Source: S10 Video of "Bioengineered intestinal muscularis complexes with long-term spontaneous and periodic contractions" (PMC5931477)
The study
The authors isolate cells from the intestinal smooth muscle layers of 3- to 7-day-old mice, grow them in a serum-free "muscularis medium", and use drugs to test which cell types take part in any contractile activity.

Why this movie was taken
Niflumic acid blocks the calcium-activated chloride channel ANO1, which the pacemaker cells of the gut (interstitial cells of Cajal) need. Non-GFP mouse cells at day 35 of culture are filmed in greyscale phase contrast, with no fluorescent marker; a contracted cluster is expected to look darker and more compact. One panel, two consecutive parts of the same spot: before (00:00-00:44) and after (00:44-01:29) 300 µM niflumic acid. The drug was left on for 15 min at 37°C between the parts, and the framing shifts slightly. Both parts play in real time, at room temperature (22-25°C). Magnification 40x; no scale bar seen. The black arrow marks the cell cluster that was measured.

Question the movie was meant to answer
How does the movement of the cell clusters, if any, compare before and after niflumic acid?

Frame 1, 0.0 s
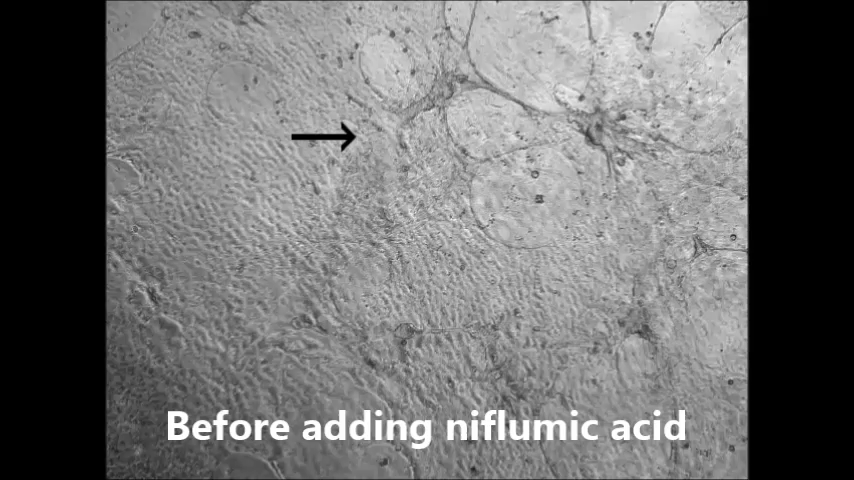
Muscle-layer cells from neonatal mouse gut have, after 35 days in culture, built a dense, layered tissue rather than a scatter of single cells. Most of the field is a continuous, finely ridged sheet, probably smooth muscle. Dense nodes beyond the marked cluster send out tapering strands that border smooth, rounded, thinner areas. The strands look taut, as if the tissue has pulled itself together over weeks, but they could also include neurites and glia from enteric ganglia; without a marker, phase contrast cannot separate these cell types.

In the intact gut, interstitial cells of Cajal (ICC) set the rhythm. Calcium released from their internal stores opens ANO1, chloride leaves, and the cell depolarises. That slow wave passes through gap junctions to smooth muscle, where voltage-gated calcium channels open and myosin shortens the cell. Enteric neurons adjust this activity. Niflumic acid should cut the chain at ANO1, so the experiment asks whether any movement here depends on ICC-type pacing, although the drug also affects other channels.

The culture is now untreated. The marked cluster lies within the sheet and is only slightly denser than its surroundings, which could mean it is relaxed, but one still frame cannot show whether it contracts. At room temperature any rhythm should be slower than at 37°C.

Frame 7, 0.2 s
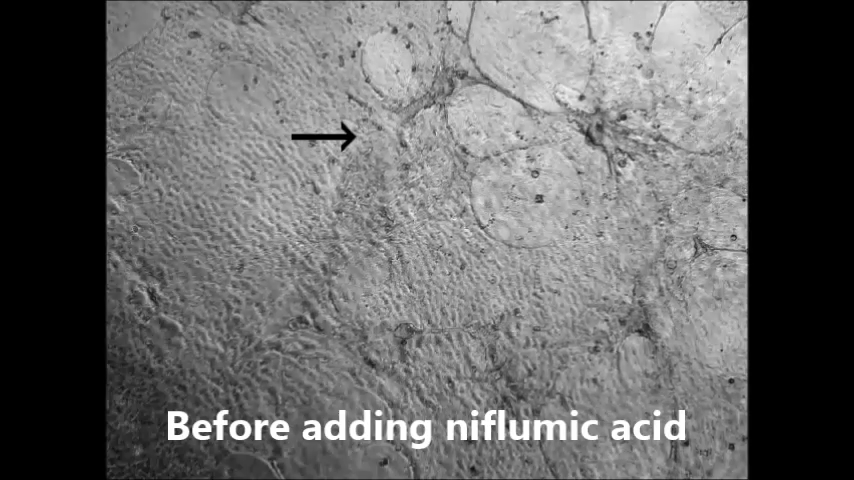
The tissue shows no clear contraction over this fifth of a second. The marked cluster keeps its outline and density, and the dense nodes, their strands and the rounded thin areas stay in register. The fine texture of the muscle sheet differs slightly, but neighbouring landmarks do not move together toward any centre, as they would if cells were shortening and pulling on the sheet; video compression could account for the difference.

This does not mean the culture is quiescent. Smooth muscle shortens slowly, because calcium must first activate myosin light-chain kinase through calmodulin, and smooth-muscle myosin then cycles slowly. In intact gut, a phasic contraction typically takes a second or more, and probably longer at room temperature. The interval could therefore fall in a pause between contractions or catch too little of one to see.

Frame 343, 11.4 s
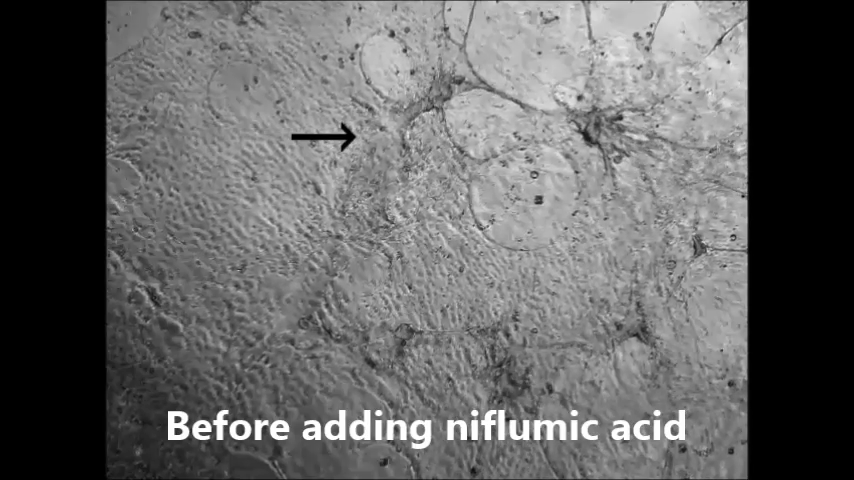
The untreated tissue beats rhythmically: the marked cluster contracts and relaxes fully five times in 11 s, starting near 0.6, 2.9, 5.1, 7.7 and 10.0 s. With each beat the cluster darkens and shrinks, its neighbouring node is drawn toward it, the radiating node across the strand gathers into a tight mass, and a node farther down the sheet darkens. Small particles in the large rounded thin area barely move, so muscle is pulling locally rather than the dish drifting. At 11.4 s the upper nodes are spreading again after the fifth beat.

The muscle takes about half a second to gather, stays short for most of a second, then lengthens in a little under a second. That is probably calcium entering, being held up during a plateau of depolarisation, and then being cleared. The beat returns every 2.4 s, about 25 per minute; intact mouse small intestine contracts at about 37 per minute (PMC7817771), so a somewhat slower rhythm fits room temperature.

The separate nodes tighten within a fraction of a second of each other, which suggests electrical coupling or a shared pacemaker, although mechanical pull could contribute. Whether ICC drive the beat is untested before the drug.

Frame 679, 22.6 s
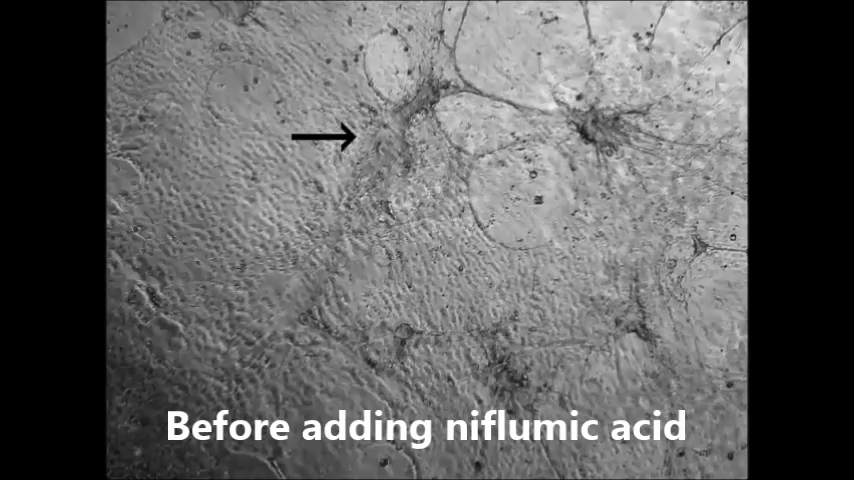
The untreated muscle tissue keeps the same rhythm: the marked cluster contracts near 12.5, 14.8, 17.2, 19.5 and 22.0 s, and at 22.6 s it is caught near the peak of the fifth of these beats. There the cluster is dark and dense, the neighbouring node is pulled toward it, and the thin area beneath the strand is flattened, while particles in the large thin area stay put. This convergence indicates shortening in or beside the cluster, probably by smooth muscle, rather than passive drift.

The sites do not shorten at quite the same instant. The cluster and its neighbouring node lead, the radiating node follows about 0.1-0.2 s later, and the node lower in the sheet begins about 0.2-0.4 s after that. A repeated order of this kind suggests excitation that starts nearer the marked cluster and spreads through coupled cells, perhaps by gap junctions, although upper muscle tugging on the sheet could add to the delay. The beat-to-beat interval changes little, as expected from one dominant pacemaker. ICC pacing remains plausible but unproven; muscle could also generate its own rhythm.

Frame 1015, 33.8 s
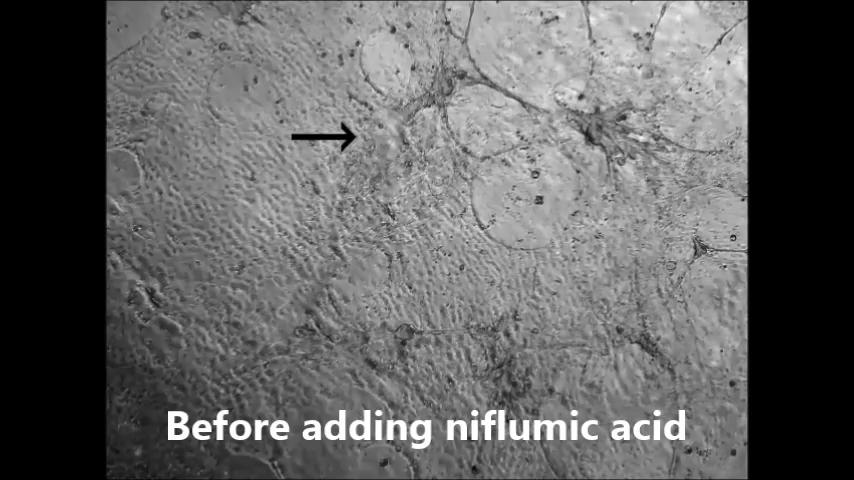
The untreated muscle goes on beating about every 2.4 s, but excitation is not uniform across the culture. The radiating node contracts near 24.6, 26.9, 29.4 and 31.9 s, and the marked cluster takes part in the first three beats. Near 32 s the neighbouring node is scarcely drawn in, the thin area under their strand stays tall, and the cluster shifts as a whole without shrinking toward it, although the radiating node gathers normally. By 33.8 s the upper nodes are spread.

A patch at the far margin of the sheet, away from the nodes, shows the same weakness of coupling. It had been twitching at a similar rate, but stays lengthened from about 25 to 31 s before it resumes. The muscle there is evidently not obliged to follow the main beat, so the link between regions is probably loose, perhaps through sparse gap junctions or cells that sometimes fail to reach threshold.

The lower node again darkens a few tenths of a second after the radiating node, so the spread still runs from the upper nodes toward it. Whether the pacing needs ANO1 remains untested.

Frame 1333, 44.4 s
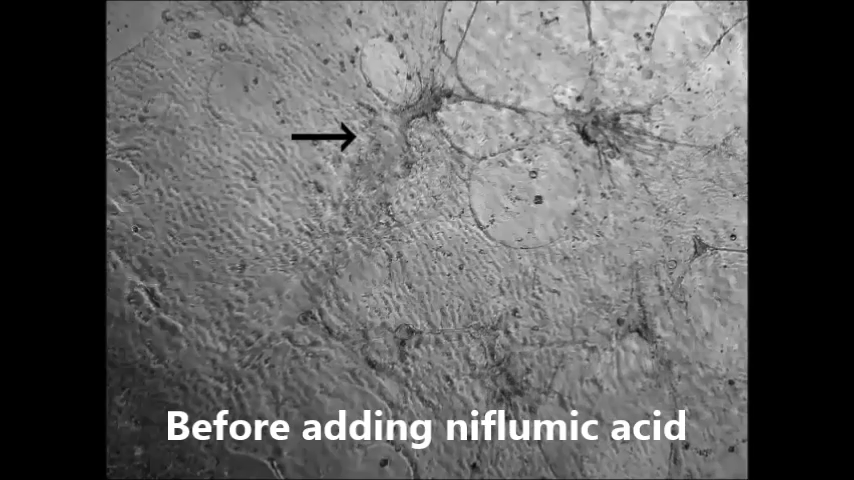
The untreated muscle tissue contracts fully four more times, near 34.3, 36.7, 39.2 and 41.6 s, and begins another beat at 44.0 s, which is still building as the baseline ends at 44.4 s. The cluster has recovered from its incomplete beat: each time it darkens, its neighbouring node is drawn toward it, the strand between the two nodes straightens and the thin area beneath it flattens, so the strand is probably being stretched. The full baseline holds about 19 beats of the radiating node in 44 s, one every 2.4 s.

The order of firing persists. The cluster and neighbouring node shorten first, the radiating node within about 0.2 s, and the lower node about 0.3-0.5 s after that. The lower node is therefore still dark while the upper nodes loosen, which reflects its late start. One coupled rhythm with a delay explains this better than independent pacemakers at these sites. The patch at the far margin is the exception: it skips a beat near 36-37 s and now contracts out of step with the cluster, so it probably has a pacemaker of its own. Either ICC or muscle could set these rhythms, and the drug tests whether they depend on ANO1.

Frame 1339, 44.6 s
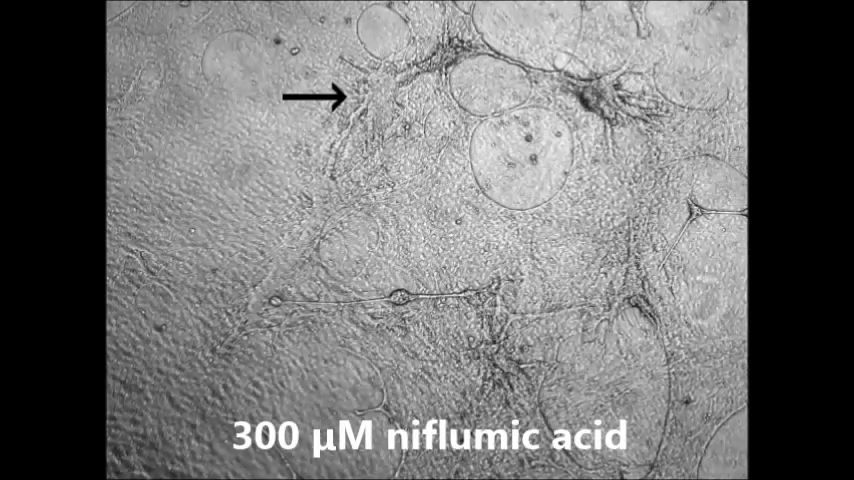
After 15 minutes in niflumic acid, the tissue is intact and the marked cluster appears relaxed. Relative to the large thin area, the neighbouring node now sits farther from the cluster and nearer the radiating node, whose own place is almost unchanged. The thin area beneath their strand, being flattened by the last untreated beat, is rounded again, and the marked cluster has loosened into fibres. This looks like the release of the pull seen at 44.4 s. The darkness of the nodes and the sharpness of the fibres cannot be compared across the break because focus and lighting differ.

No shortening is clear in the first fifth of a second, but the untreated tissue also spread out between beats, so this could be a pause. Since the untreated beat came every 2.4 s, stillness for well over that would be needed to show that the rhythm has stopped. If it has, ANO1 block probably removed the pacemaker depolarisation, although niflumic acid also blocks other channels. The persisting strands and nodes argue against gross detachment.

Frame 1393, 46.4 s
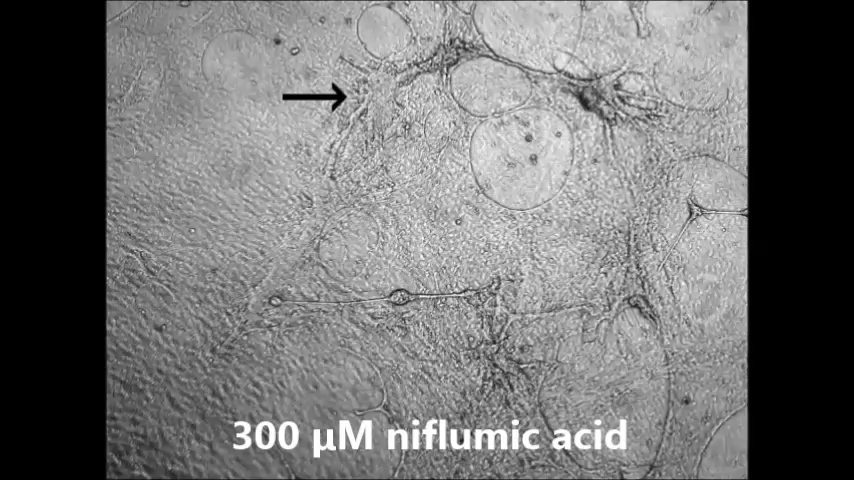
The drug-treated tissue is not silent: the band of muscle sheet between the radiating node and the rim of the lower thin area contracts once, beginning as the recording starts, peaking near 45.3 s and mostly over by 46.4 s. The rim is pulled up and the radiating node's lower strands are drawn down, so the two ends converge on shortening muscle in the band. The strand between the upper nodes also shortens slightly, drawing the neighbouring node a little toward the radiating node.

The marked cluster takes no part. It shows no measurable displacement, where the untreated cluster shrank clearly every 2.4 s, and the thin area beneath the strand stays round. Even the neighbouring node moves only a small fraction of its former distance, and in the opposite direction, away from the cluster. The muscle can therefore still raise calcium and shorten in niflumic acid, at least in the band. The band may have incompletely blocked or ANO1-independent pacing, with excitation no longer reaching the cluster. The interval is still shorter than one untreated cycle, so a pause at the cluster is not yet excluded.

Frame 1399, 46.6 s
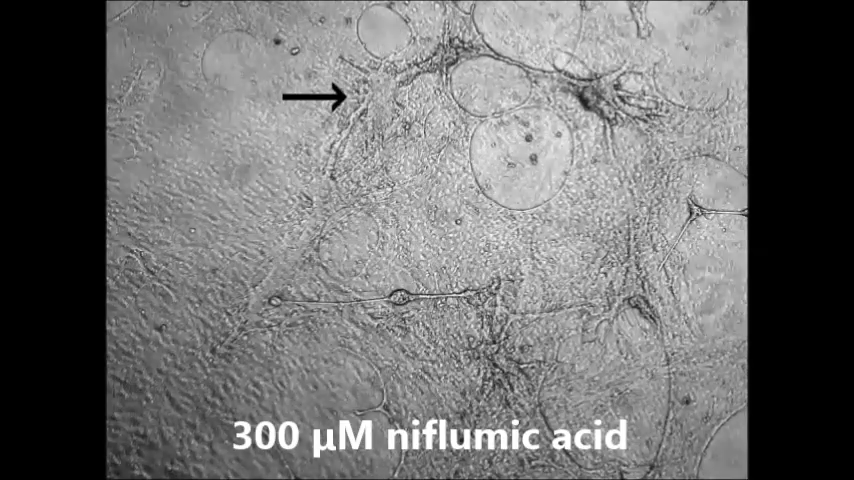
The drug-treated tissue starts no new contraction in this fifth of a second. The band below the radiating node has almost finished lengthening after its contraction, and its strands and the rim of the lower thin area are back close to rest. The marked cluster keeps its fibres, and the rounded thin areas beside it hold their shape, so no pull is reaching their edges. The fine-grain changes elsewhere in the sheet are probably video compression.

About 2 s have now passed in the treated recording without a beat at the cluster, slightly less than one untreated cycle of 2.4 s. The stillness there fits loss of ANO1-dependent pacing or direct relaxation of the muscle by niflumic acid, but an ordinary pause between beats would look the same.

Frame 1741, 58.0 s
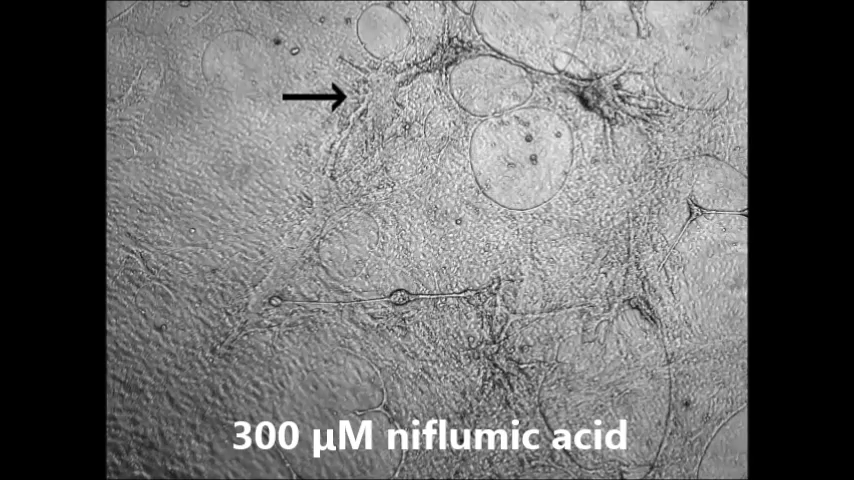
The drug-treated cluster has now missed at least five beats, so its rhythm has stopped or slowed greatly. About 13.4 s have passed since the treated recording began, more than five untreated cycles of 2.4 s. The marked cluster keeps its fibres, its neighbouring node stays almost in place, the radiating node remains splayed, and the thin area under their strand stays round. The band below the radiating node also stays lengthened throughout this interval, so its earlier contraction does not belong to a rhythm anywhere near the former rate.

The lower node, which used to follow the upper nodes, is still too. Only the end of the strand beside the radiating node seems to twitch, faintly and for about a second, near 50, 54 and 58 s. Such small, isolated movements would fit a few muscle cells firing on their own, without recruiting their neighbours.

Loss of ANO1-dependent depolarisation in ICC would explain the missing large beat. Niflumic acid could instead act directly on the muscle, for example by reducing calcium entry. The still-intact nodes and strands argue against gross detachment, but cannot show whether the cells would beat again after washout.

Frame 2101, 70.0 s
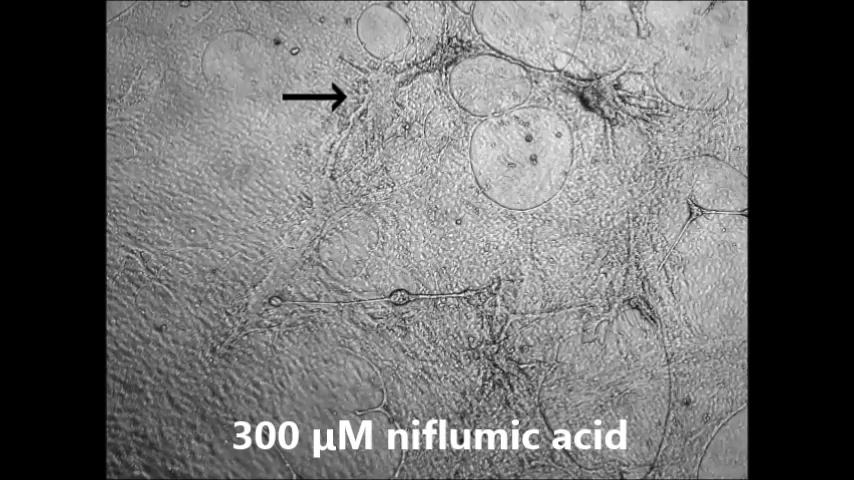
Local muscle still contracts in the drug, although the marked cluster does not. The band below the radiating node shortens again at 60.3 s, peaks near 61 s and relaxes by about 62 s, pulling up the rim of the lower thin area and drawing down the radiating node's lower strands. A separate patch at the far margin of the sheet twitches near 58.8 and 66.5 s, when the band is at rest.

The two sites fire at different times, so they probably have separate pacemakers or separate excitable cells, with no shared beat to bring them together. That patch was already loosely coupled before the drug. The marked cluster and the neighbouring node stay still, and the thin area under their strand stays round, for about 25 s, some ten untreated cycles.

The muscle at the cluster has stopped in a relaxed state, not locked in sustained contraction. Since muscle elsewhere can still raise calcium and shorten, its contractile machinery is not generally disabled. Failure of ANO1-dependent drive, loss of spread between regions, or a raised threshold in the muscle would each leave such isolated twitches. Room temperature alone does not explain the arrest, but this movie has no vehicle control for the handling and 15-minute incubation.

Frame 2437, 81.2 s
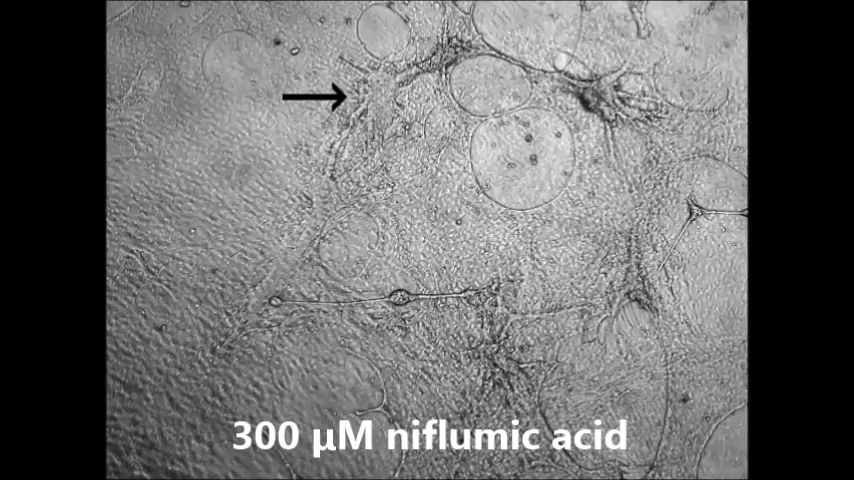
The muscle band between the radiating node and the rim of the lower thin area contracts twice more in the drug: it shortens from 71.2 s to a peak near 71.8 s, relaxes mostly by 73.5 s, and begins again at 80.6 s, peaking near 81.2 s. Its fibres gather and darken, the rim is pulled up, and the radiating node's lower strands are drawn out taut. The rim moves more than half as far as it did in untreated beats, but the radiating node only about a quarter as far or less, so the pull is strong locally and fades toward the upper nodes.

The marked cluster keeps its fibres, its neighbouring node stays almost in place, and the thin area under their strand stays round, so the large coordinated beat is still missing there. Near 74 and 78 s only the strand end beside the radiating node twitches faintly. Muscle in the band can evidently still raise calcium and shorten, which argues against a general loss of contractility. Niflumic acid may have left incompletely blocked or ANO1-independent pacing there, while excitation no longer spreads or reaches threshold at the cluster. The band's last three contractions are about 9-11 s apart, a slow, irregular rhythm compared with 2.4 s before the drug.

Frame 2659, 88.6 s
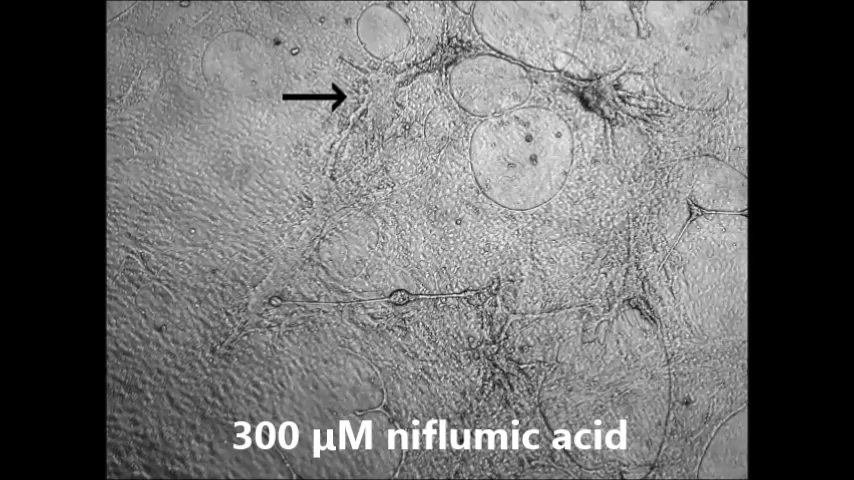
The band's contraction ends: its muscle lengthens again, and no new beat follows by 88.6 s. The rim of the lower thin area settles within about a second, while the gathered fibres and the radiating node's lower strands return more slowly, mostly by about 84-85 s. The main release is about as quick as in an untreated beat, so calcium clearance and myosin dephosphorylation probably still work at close to their former speed.

This contraction reaches slightly farther than the earlier ones. The lower node, still until now in the drug, darkens and gathers weakly near 82 s, about a second after the band, and then spreads. Excitation or pull can therefore still travel a short way from the band, but it does not reach the marked cluster.

Having contracted about every 2.4 s before the drug, the cluster shows no beat in 44 s of treated recording, while local shortening persists elsewhere. Loss of ANO1-dependent ICC drive fits this well, with the band perhaps firing on its own. However, niflumic acid's effects on other channels could also raise the muscle's threshold, and neither washout nor a vehicle control is shown.

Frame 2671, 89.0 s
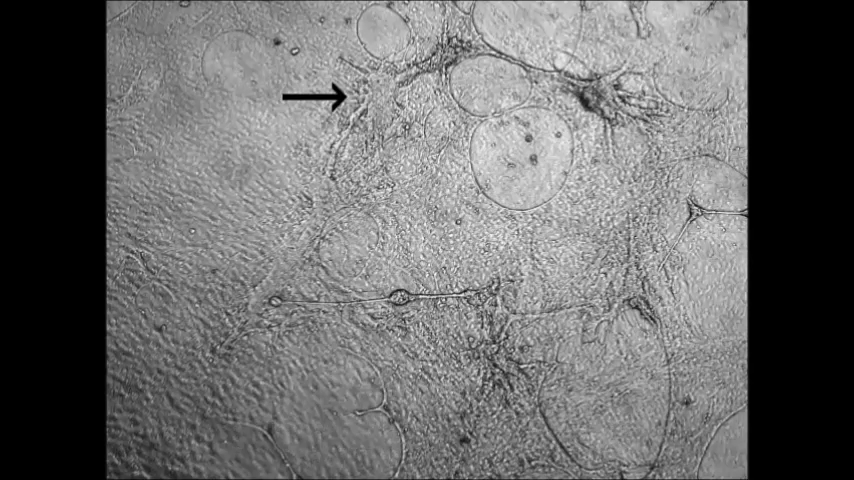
The drug-treated tissue stays relaxed as the recording ends, with no visible change over these last 0.4 s. The marked cluster keeps its fibres, the thin area under the strand stays round, and the band below the radiating node remains spread. If that band does fire about every 9-11 s, its next contraction would be due after about 90 s, so this stillness neither supports nor rules out a residual rhythm. The disappearing caption uncovers more intact sheet and thin-area rims, which again argues against gross detachment.

Overall, the marked cluster went from a beat every 2.4 s to none detectable in 44 s of drug, an interval in which about 18 beats would have been expected. The band below it fell to four contractions, near 45, 61, 72 and 81 s. That fits a need for ANO1-dependent pacing, probably by ICC, to drive the large coordinated beat. Niflumic acid's effects on other channels, and the handling itself, remain alternatives.

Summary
Over 35 days, gut muscle-layer cells built a connected sheet with dense nodes and taut strands. In intact gut, ICC depolarise through ANO1 and excite smooth muscle through gap junctions; calcium then activates myosin. This unlabelled culture shows only the mechanical result.

Before the drug, the tissue beat steadily, about 19 times in 44 s, or once every 2.4 s (25 per minute). Each beat gathered in about half a second, held, and spread in a little under a second. The marked cluster contracted with nearly all of them, drawing its neighbouring node in, but one beat near 32 s largely failed there. The cluster and neighbouring node led, the radiating node followed within 0.2 s, and the lower node came last.

After 15 minutes in niflumic acid (44.6-89.0 s), the cluster did not move detectably. The muscle was not wholly silent: the band below the radiating node contracted near 45, 61, 72 and 81 s, and a patch at the far margin of the sheet twitched near 58.8 and 66.5 s.

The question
The marked cluster moved rhythmically before niflumic acid and showed no contraction in 44 s afterwards, when about 18 would have been expected. The movie answers clearly for this cluster, but "all movement stopped" would be wrong, because two separate regions still shortened, rarely and out of step. It only partly answers the mechanism. Loss of ANO1-dependent ICC pacing fits, but niflumic acid also blocks other chloride channels and some transmitter receptors (PMC7438329), and this movie shows no ICC marker, vehicle control or washout. Arrest alone is not specific: in a companion movie of this study, the nitric oxide donor SNP also ended a culture's rhythmic beating.

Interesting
1. The lower node shortened up to half a second after the radiating node, and the cluster and its neighbour slightly before both. Excitation may start nearer the cluster and spread. Confidence is moderate, since the delays are short and mechanical pull could contribute. Calcium imaging with a gap-junction blocker, then KIT staining for ICC, would test this.

2. In the drug, the band and the margin patch fired separately and much more slowly. The margin patch already skipped beats and drifted out of step before the drug, so coupling was loose there from the start. The band may have incompletely blocked or ANO1-independent pacing that no longer spreads to the cluster. I am confident of the shortening, unsure of its cause. A dose series with a more selective ANO1 blocker such as Ani9 (PMC4878759), calcium imaging, tetrodotoxin to silence neurons, and washout would help.

3. A straight strand carrying rounded swellings, clearest in the treated part, crosses the lower sheet. It could be neurites linking small groups of enteric neurons and glia, or simply stretched muscle. Confidence is low. Staining for TUJ1, S100 and smooth-muscle actin would identify it; cutting it while imaging calcium would show whether it carries signals.

